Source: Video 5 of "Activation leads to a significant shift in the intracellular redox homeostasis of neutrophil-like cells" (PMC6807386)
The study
The authors make a human myeloid line, PLB-985, that stably expresses the redox sensor roGFP2 in the cytoplasm, differentiate it into neutrophil-like cells, and follow the sensor after PMA or bacteria, with and without inhibitors.

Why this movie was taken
It is one of eight single-cell movies (Videos 2-9) from one live confocal recording of these cells mixed with antibody-opsonized, mCherry-expressing E. coli, about 100 bacteria per cell. No inhibitor is mentioned. roGFP2 is excited at 405 and 488 nm; a higher 405/488 ratio means a more oxidized sensor. An opening card shows a green overview with eight outlined, numbered cells (Cell 4 in orange) and a graph of Cell 4's ratio against time. A closing card shows false-colour ratio images at two times with Cell 4 outlined (normalized scale 0.1-1.0, blue low, red high). The scale bar appears to read 5 µm. Printed time window: 19.5 to 40.68 min.

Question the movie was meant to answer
What does the cytoplasmic roGFP2 ratio do over time in this individual cell in the presence of bacteria, and how does it compare with its neighbours?

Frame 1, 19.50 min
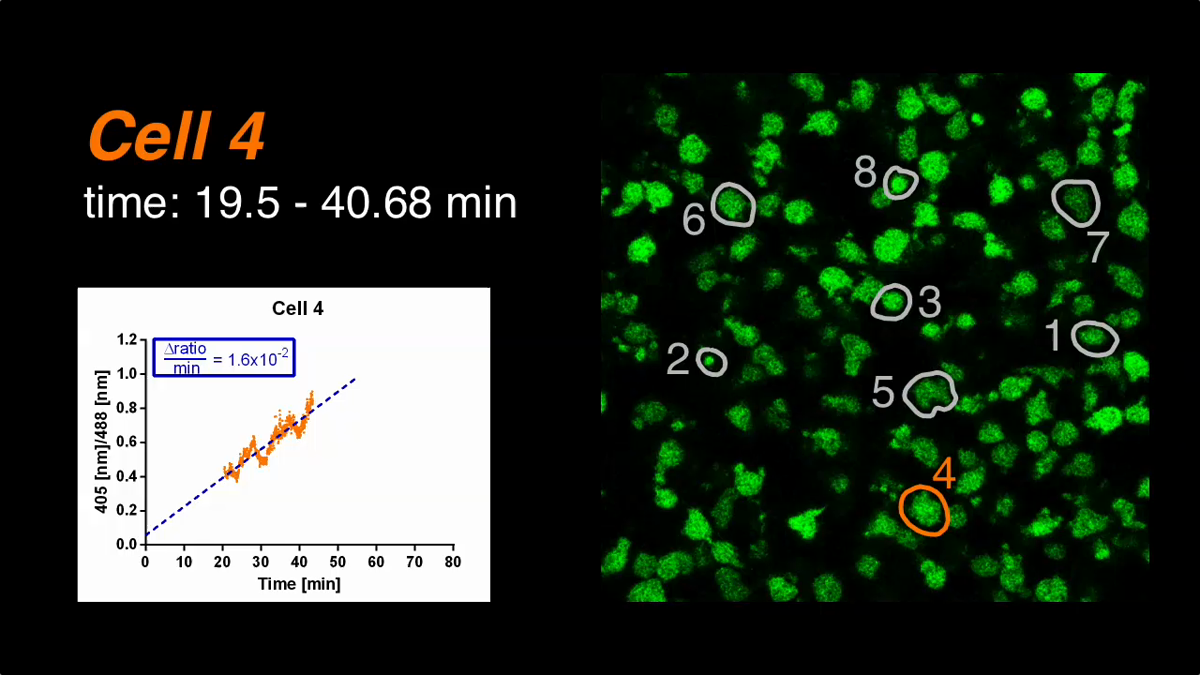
These neutrophil-like cells are built to take up antibody-coated bacteria. In neutrophils, Fc receptors bind the antibody, actin wraps membrane around the bacterium, and NADPH oxidase assembles on the phagosome and makes superoxide, which yields hydrogen peroxide. Some peroxide can cross into the cytoplasm, where glutathione and thioredoxin systems, fed by NADPH, oppose oxidation. Cytoplasmic roGFP2 reports that balance, mainly by equilibrating with glutathione through glutaredoxin; it does not measure superoxide directly. The experiment asks how far and how steadily the balance shifts in Cell 4.

The overview shows a crowded population with sensor throughout the cell bodies. Brightness differs between cells, but this probably reflects expression and focal plane as much as redox state. The bacteria are not visible here, so contact or uptake cannot be judged yet.

The graph summarizes what is coming: Cell 4 starts near 0.4 at about 20 min and passes 0.8 by about 43 min, averaging 0.016 per minute. The cytoplasm becomes more oxidized, but with dips near 24, 30 and 40 min. Those could be partial re-reduction between bursts of oxidant, or changes in the optical section as the cell moves. The fitted line before 20 min is extrapolation.

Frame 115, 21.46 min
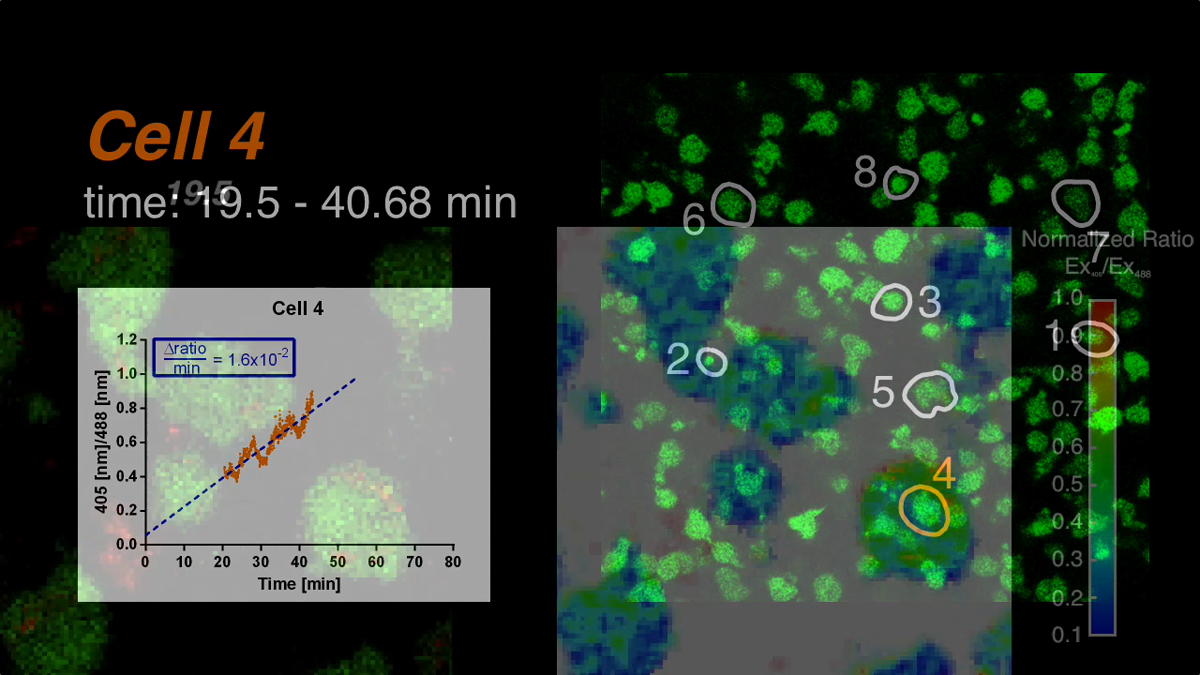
By the start of the recording, some cells are already in contact with bacteria, and their cytoplasmic redox states already differ. The close-up is only fading in and its own clock still reads 19.5 min, so this is a starting state, not a change over two minutes.

mCherry bacteria lie between cells and over several cell bodies, which updates the earlier note that they could not be seen. One rounded cell, probably Cell 4, carries a cluster along one margin. Fc receptor binding or early phagocytosis would fit, but one optical section cannot separate attached from engulfed bacteria.

That cell's sensor ratio is higher than its neighbours', with patches near 0.4 where they are mostly 0.2-0.3; the fade makes these values approximate. Peroxide from NADPH oxidase at contact sites could already be pushing its glutathione pool toward oxidation. However, a nearby larger cell also has bacterial signal and a mostly lower ratio, so contact alone may not set the response.

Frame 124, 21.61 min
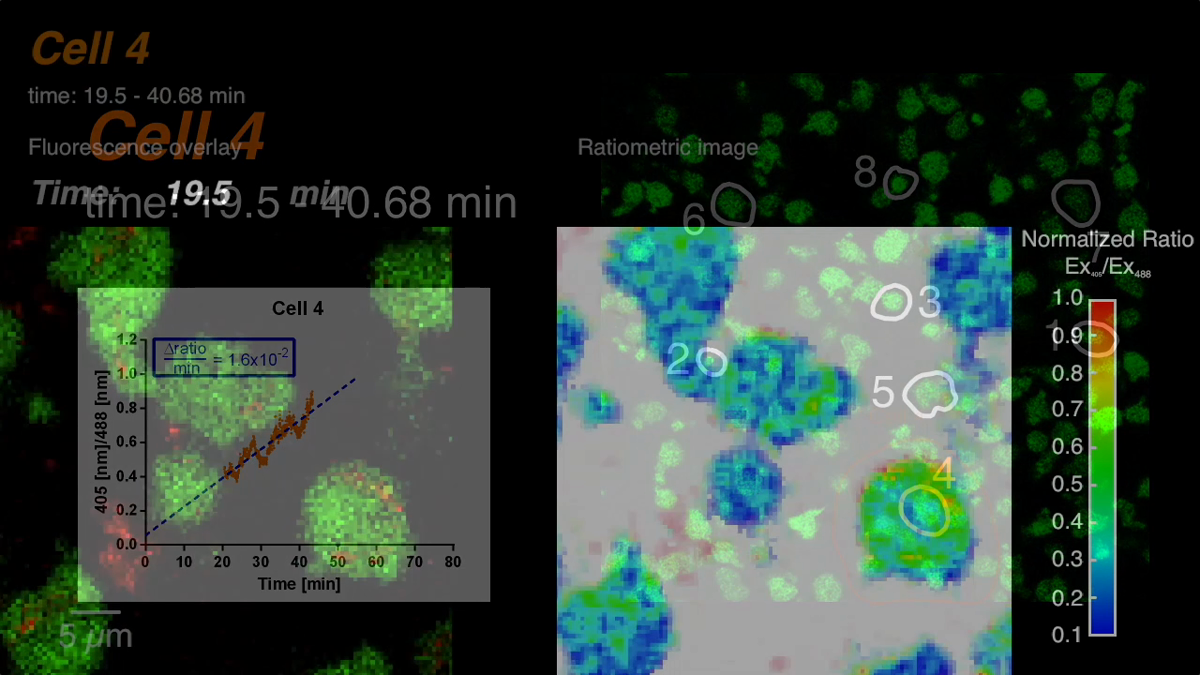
Nothing has progressed biologically: the recording's clock still reads 19.5 min, and the rising ratio colours come from the fade clearing. What becomes readable is how differently these cells start.

The rounded cell, probably Cell 4, already holds a more oxidized sensor than its neighbours. Much of its cytoplasm reads about 0.3-0.6, averaging near 0.45. The cells around it stay mostly at 0.2-0.3, including the larger cell with bacterial signal, which has only scattered higher patches. Cell 4 may have engaged bacteria earlier, produced more oxidant, or have less capacity to regenerate reduced glutathione.

Its highest values lie along the upper margin, near the clustered bacteria, but this does not show peroxide entering there. Neighbouring cells without obvious bacteria at that edge are also higher along their upper margins than their lower ones, so a small offset between the two excitation images is the likelier cause, and the cell's interior is the safer guide to its redox state.

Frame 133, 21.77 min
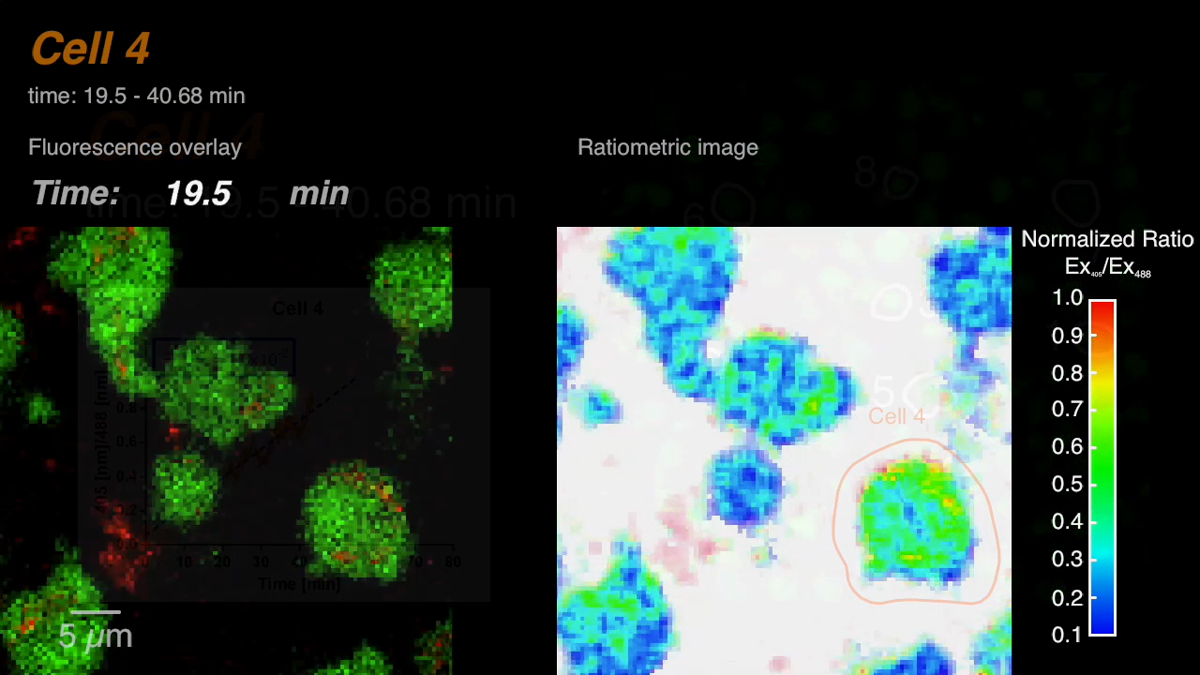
The outline now confirms that the rounded, more oxidized cell is Cell 4. The recording's clock still reads 19.5 min, so no redox change has occurred yet.

Cell 4 has mCherry signal along its upper margin and in a second patch near its lower edge, so it has already bound or engulfed bacteria. Points over these bacteria read somewhat higher than the rest of its cytoplasm, reaching 0.6-0.8, while its centre is nearer 0.3-0.4. The larger neighbour's raised patch also lies over its bacteria, whereas the small round cell with no clear bacterial signal inside stays near 0.1-0.3. Peroxide from NADPH oxidase at those sites could oxidize nearby sensor before glutathione buffering restores it.

The bacteria themselves are an equally good explanation. mCherry clumps lying free between the cells, where there is no host cytoplasm, also show faint but very high apparent ratios, so bacterial fluorescence under 405 nm excitation probably adds to these patches. Cell 4's oxidation extends well beyond the bacterial patches, so this does not explain all of it.

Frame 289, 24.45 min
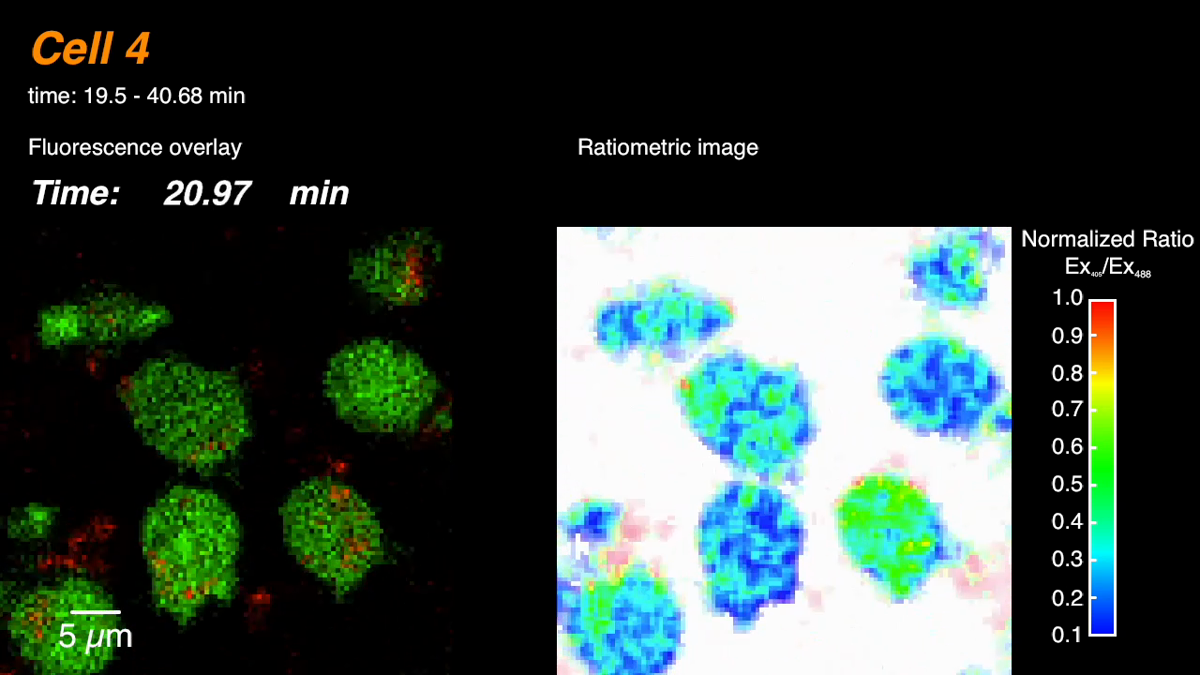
Cell 4 remains the most oxidized cell in this group as the recording's clock advances to 20.97 min, although its surface and optical section are changing. It goes from rounded to bearing a short projection, then to a tapered outline, probably through actin-driven protrusion and retraction. The cells also rearrange, partly perhaps through drift, so neighbour identities are uncertain.

Its redox balance is not yet moving: the cytoplasm averages about 0.43-0.46 throughout, in the centre as well as overall, and differences between frames are no larger than the noise. Oxidant supply and NADPH-fed glutathione reduction are therefore probably close to balanced over these 1.5 minutes, at a level above the neighbours' 0.2-0.35.

The adjacent cell has mCherry signal along its lower end yet stays mostly at 0.1-0.3, and another with a strong bacterial patch is also low. Bacterial contact alone therefore does not set the ratio; the number and age of phagosomes, oxidase activity or NADPH-dependent reduction may make the difference.

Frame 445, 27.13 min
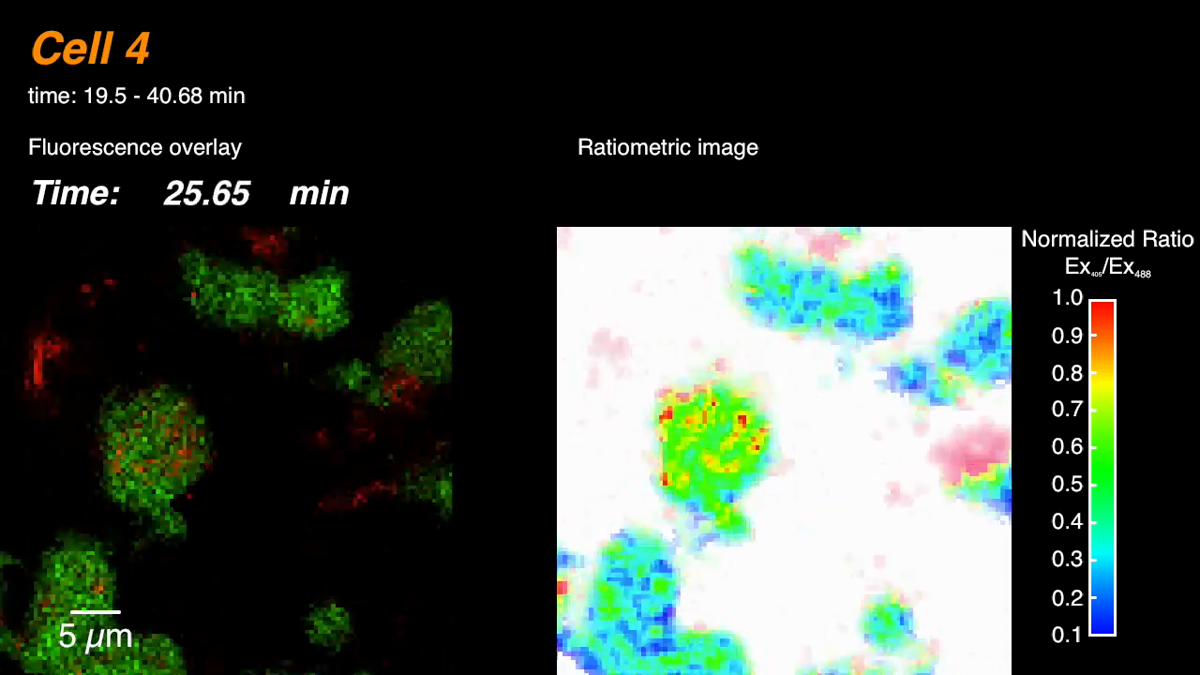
Cell 4's cytoplasm becomes more oxidized over these 4.7 minutes of recording time. It first dips very slightly, from about 0.45 to 0.42 at 22 min, which probably corresponds to the graph's dip near 24, then climbs steadily to 0.50 by 23.4 min and about 0.6 by 25.65 min, with spots near 0.8-1.0, while neighbours stay mostly at 0.1-0.4. Since the rise persists through several shape changes, focal plane or noise alone is an unlikely cause.

mCherry already forms an arc beneath Cell 4's upper margin at 21.2-21.4 min. At 21.6-21.8 min a string of bacteria touches a notch between its lobes, but the string has moved off by the next section and a tuft stays outside the lobe's tip until about 22.2 min, so its uptake is not seen. From 22.5 min the arc strengthens, and by 24-25 min mCherry is spread through the interior. This would fit phagosomes moving inward, although a different optical section could look the same. New phagosomes could add NADPH oxidase activity, with peroxide outpacing glutathione reduction.

Bacterial fluorescence cannot account for the rise, because cytoplasm free of mCherry climbs with it. Cell 4 keeps remodelling, ending rounded with a trailing projection, so it remains motile while oxidizing.

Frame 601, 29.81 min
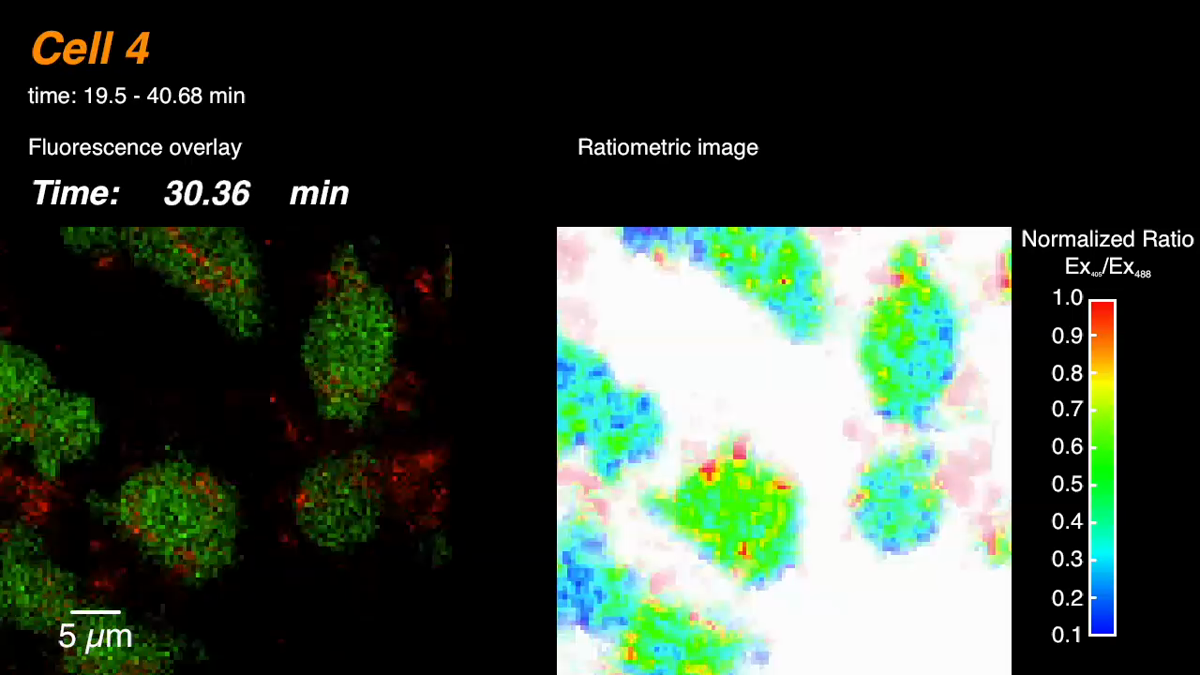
Cell 4's oxidation is not a one-way climb: it peaks, partly reverses, then begins to rise again. Its cytoplasm averages about 0.7 at 26.5-26.7 min on the recording's clock, falls to about 0.53 between 28.4 and 29.5 min, and returns to 0.6 by 30.36 min. The graph shows the same peak and dip slightly later, near 28 and 30-31, because its time axis runs about 5% ahead of the clock. NADPH-fed glutathione reduction probably overtakes a weakening oxidant supply for a few minutes. Most neighbours do not fall during this time; their typical ratio creeps up, and Cell 5 of the same recording, filmed separately, stays strongly oxidized, so the reversal belongs to Cell 4 and not to the whole field. The cell's section is smaller and dimmer at the peak, which may exaggerate the swing, although oxidized roGFP2 also emits less under 488 nm excitation (PMC3621206).

At 28.83 min Cell 4 extends a lobe against a bacterial clump, and by 29.55 min an mCherry patch lies inside that margin, suggesting uptake while the ratio is low. The new rise begins soon afterwards. mCherry now mostly rings the cell edge, so the earlier scatter may reflect optical section rather than phagosomes moving inward.

Some neighbours now reach 0.4-0.6, narrowing Cell 4's lead, although cells entering the field complicate comparison.

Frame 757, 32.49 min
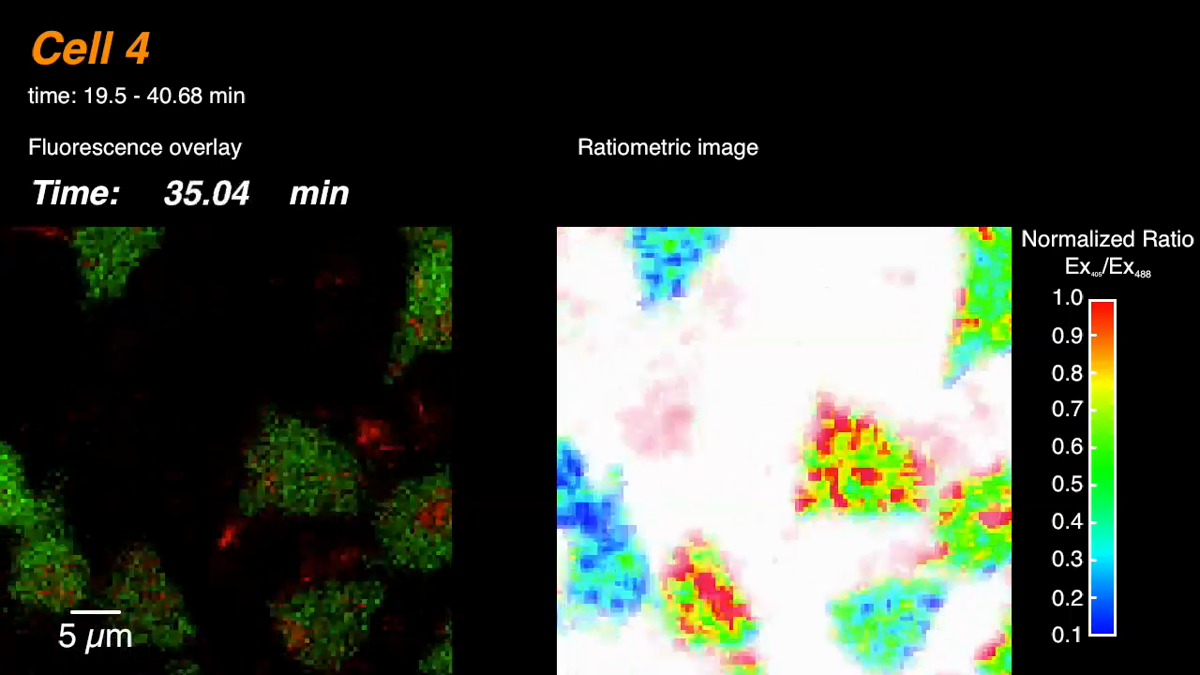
Cell 4 keeps losing ground to oxidant: its cytoplasm averages about 0.6 at 30.4 min, 0.67 by 31.3 min, 0.74 by 33 min and 0.78 at 35.04 min, with many points near 1.0. Peroxide supply probably now exceeds NADPH-fed glutathione reduction across the cytoplasm. The climb is gradual and persists through many successive sections and outlines, so noise alone is unlikely.

Between about 31.7 and 32.4 min Cell 4 almost leaves the imaged plane, shrinking to a dim, small section, so its ratio is unreliable there. It reappears at the same place at 32.5 min, still strongly oxidized, and then shifts across the field. The rounded cell with a tail, at about 0.3-0.4, enters from the field's edge while Cell 4 is still in view, so it is a different and less oxidized cell.

At 34.23 min mCherry bacteria overlap Cell 4's lower margin; by 35.04 min a clump lies outside, so this contact does not demonstrate uptake. A neighbour stays near 0.1-0.3 while a dimmer one reaches 0.8-1.0, so cells diverge within the same bacterial suspension.

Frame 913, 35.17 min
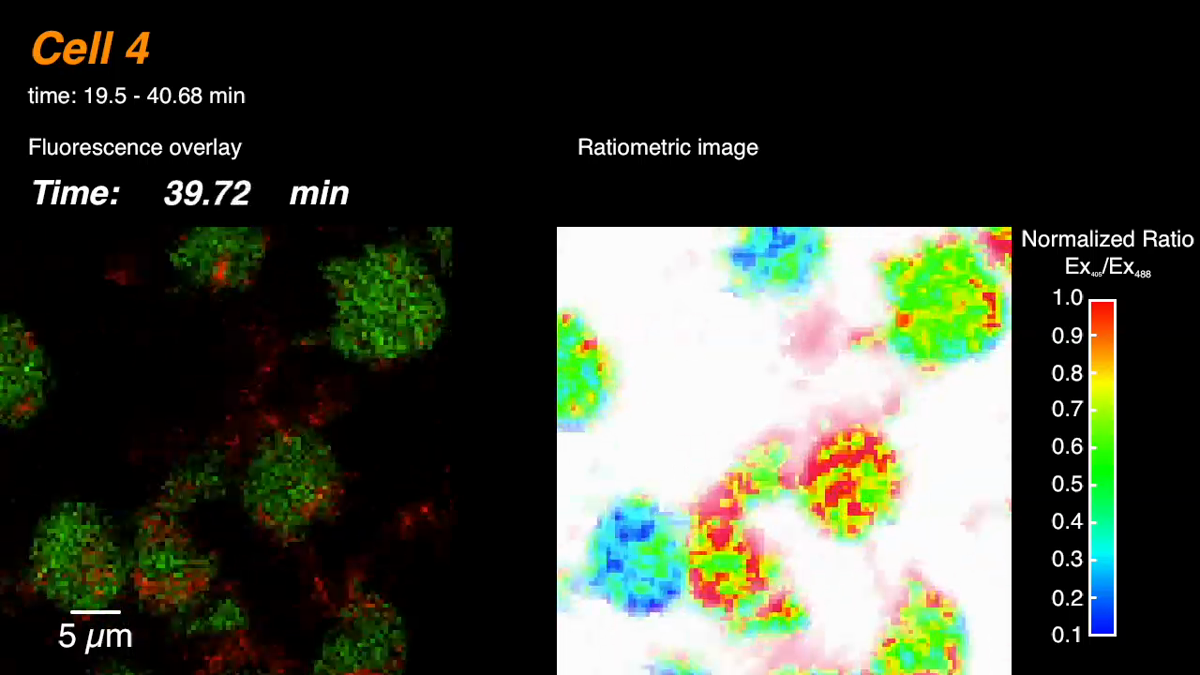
Cell 4's cytoplasm stays strongly oxidized but again moves both ways. It averages about 0.80 at 35.4-36 min on the recording's clock, eases to about 0.73 between 37.4 and 38.5 min, then climbs to about 0.8 by 39.72 min. NADPH-fed reduction probably gains briefly before oxidant supply overtakes it, but this swing is less secure than the earlier one. Cell 4's section also becomes larger when the ratio falls, and the oxidized lower neighbour eases at about the same time, from about 0.84 to 0.7, so a small change of focal plane or a shared influence could contribute.

Cell 4 remains motile at this high ratio. It is rounded near 37.4 min, puts out a branched trailing process between about 37.6 and 38.6 min, and has drawn it in by about 38.8 min. mCherry inside its right margin persists through these changes, which fits retained phagosomes, though not proof of engulfment. The bacterial strands above it touch the cell but mostly remain outside.

The uppermost neighbour stays near 0.3 despite a bright bacterial patch, while the lower neighbour with mCherry averages about 0.8 at its highest. Bacterial association alone therefore still does not predict oxidation.

